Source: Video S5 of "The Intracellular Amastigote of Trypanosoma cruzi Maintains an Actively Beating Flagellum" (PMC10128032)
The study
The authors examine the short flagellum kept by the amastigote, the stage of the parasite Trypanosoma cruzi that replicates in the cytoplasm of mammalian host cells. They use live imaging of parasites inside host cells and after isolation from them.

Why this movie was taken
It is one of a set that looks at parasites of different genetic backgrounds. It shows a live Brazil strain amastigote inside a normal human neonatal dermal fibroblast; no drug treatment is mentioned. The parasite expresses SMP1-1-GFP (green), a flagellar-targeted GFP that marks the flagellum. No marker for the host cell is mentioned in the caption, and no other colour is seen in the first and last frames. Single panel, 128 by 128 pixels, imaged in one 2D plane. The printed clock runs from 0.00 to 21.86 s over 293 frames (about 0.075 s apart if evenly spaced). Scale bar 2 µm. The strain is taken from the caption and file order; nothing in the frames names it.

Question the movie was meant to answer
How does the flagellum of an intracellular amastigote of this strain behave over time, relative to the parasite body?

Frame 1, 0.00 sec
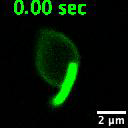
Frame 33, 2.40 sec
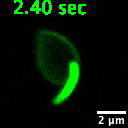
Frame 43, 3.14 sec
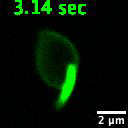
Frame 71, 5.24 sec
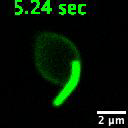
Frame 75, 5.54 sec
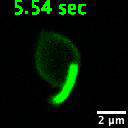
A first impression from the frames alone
The amastigote flagellum, long described as immotile, bends repeatedly inside the host cell. Seen: the shaft changes among a sharp single bend (5.24 s), an S shape (6.74 and 21.86 s) and nearly straight (14.00 s), while its inner end stays in nearly the same place. About 13 bends start in 22 s. Established: amastigote axonemes are reported to retain dynein arms and the central pair, although the stage was called immotile. Inference: the bending is powered by dynein, because passive jostling or host flow should not repeatedly place opposite bends in one short shaft.

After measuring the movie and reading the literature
Parasite's short flagellum beats inside host cells
The short tail kept by one Chagas parasite inside a human cell, a kind of tail long thought motionless, bends 7 to 12 times in this movie, which is the headline result of the paper the movie comes from.

The flagellum in this movie bends repeatedly, well beyond measurement noise. Traced in all 293 frames, the angle between its outer and inner parts ranges from about 45 degrees (frame 73) to zero (frame 225), with noise near 2 degrees. A sharp bend forms at frames 70-75 and S shapes appear at 89-93 and 292-293, although my strict numerical test did not flag them. There are no duplicated frames. Loss of light from the outer half late in the movie is most simply the flagellum leaving focus.

Two details of the first reading need narrowing. I count 7 to 12 bends, depending on the cut-off, rather than 13. And the inner end is not simply fixed: it moves only about 0.1 micrometre, but in step with the bends, as does the far edge of the body. The rate is also uncertain, because the Methods give 200 ms per frame for this strain while the clock gives 75 ms.

Movement is plain by eye in four of five other movies. The bright-field movie was inconclusive. No paralysed or fixed control is supplied.

What is seen here is bending; what powers it is untested here. No motor mutant was examined and no host structure is marked. In the movie with labelled host mitochondria, the mitochondrion moved about as much overall as the flagellum, which goes against a simple dismissal of passive motion, although its steps were smaller and unrelated in size to those of the flagellum (r = -0.02, one cell). The decisive evidence is in the paper: beating continues after release from host cells, and a parasite respiration inhibitor largely and reversibly stops it. Dynein arms are visible. Dynein as motor is therefore a strong inference, not a demonstration.

The finding is not new. It is the title of the source paper, which cites this movie for beating across strains and measures 72 parasites at 0.69 Hz on average. A commentary discusses it, with the dynein and central-pair evidence.

The one unreported thread I tested, outward travel of the bends, held in 4 of 7 events and reversed in 3; inner bending does not lead outer bending (p = 0.24). Faster three-dimensional imaging would be needed. I score this as real, mostly correctly seen, and already reported.

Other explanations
1. Passive jostling by host organelles or flow: about 3%. For: no host marker here; body edge moves with bends; in S1 the mitochondrial position next to the flagellum varies per row by SD 1.3-4.0 px, as much as the flagellum centroid (1.5 and 2.0 px), against my first impression that it changed little. Against: in S1 the flagellum's median step is larger (2.18 vs 0.93 px) and step sizes are uncorrelated (r = -0.02, 52 steps; one cell at about 1.1 s per frame, so weak); beating persists in isolated amastigotes. 
2. Projection of a rigid rod or rocking of the whole body: about 1% as the full story. It contributes to dimming and to the small inner-end movement, but does not give changing bends; the authors note rotational 3D movement recorded in 2D. 
3. Tracing or display artefact: about 1%. 
4. GFP tag effect: the authors report beating in untagged parasites (Video S2), which I could not confirm. Fig S1 shows tagged flagella equal in length but wider than parental ones.

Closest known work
PMC10128032 (opened; source): same phenomenon and same movie; differs only in tracking the tip rather than shaft curvature. Nothing of the first reader's claim is left as new. 
PMC10470501 (opened; commentary): restates the discovery, notes dynein arms and central pair, and contrasts it with the base-to-tip waves of epimastigotes and the presumed immotile Leishmania amastigote flagellum. 
PMC10286712 (opened): same group; 'low-frequency aperiodic beating'. 
PMC12233823 (abstract only): Leishmania amastigotes build a short non-motile cilium. 
PMC9536576 (abstract only): T. brucei beats tip to base. 
PMC3263639 (epimastigote motility): not in the open collection.

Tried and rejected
Two tracings dropped: a high threshold cut off the defocused tip; a low one leaked into the body rim. Propagation direction: not supported. Strict S detector: missed the S frames seen by eye. Frame-to-frame change as a clock check: suggestive only. S2 variability map: contaminated. My first statement that S1 mitochondria change little was not borne out by measurement and is withdrawn.

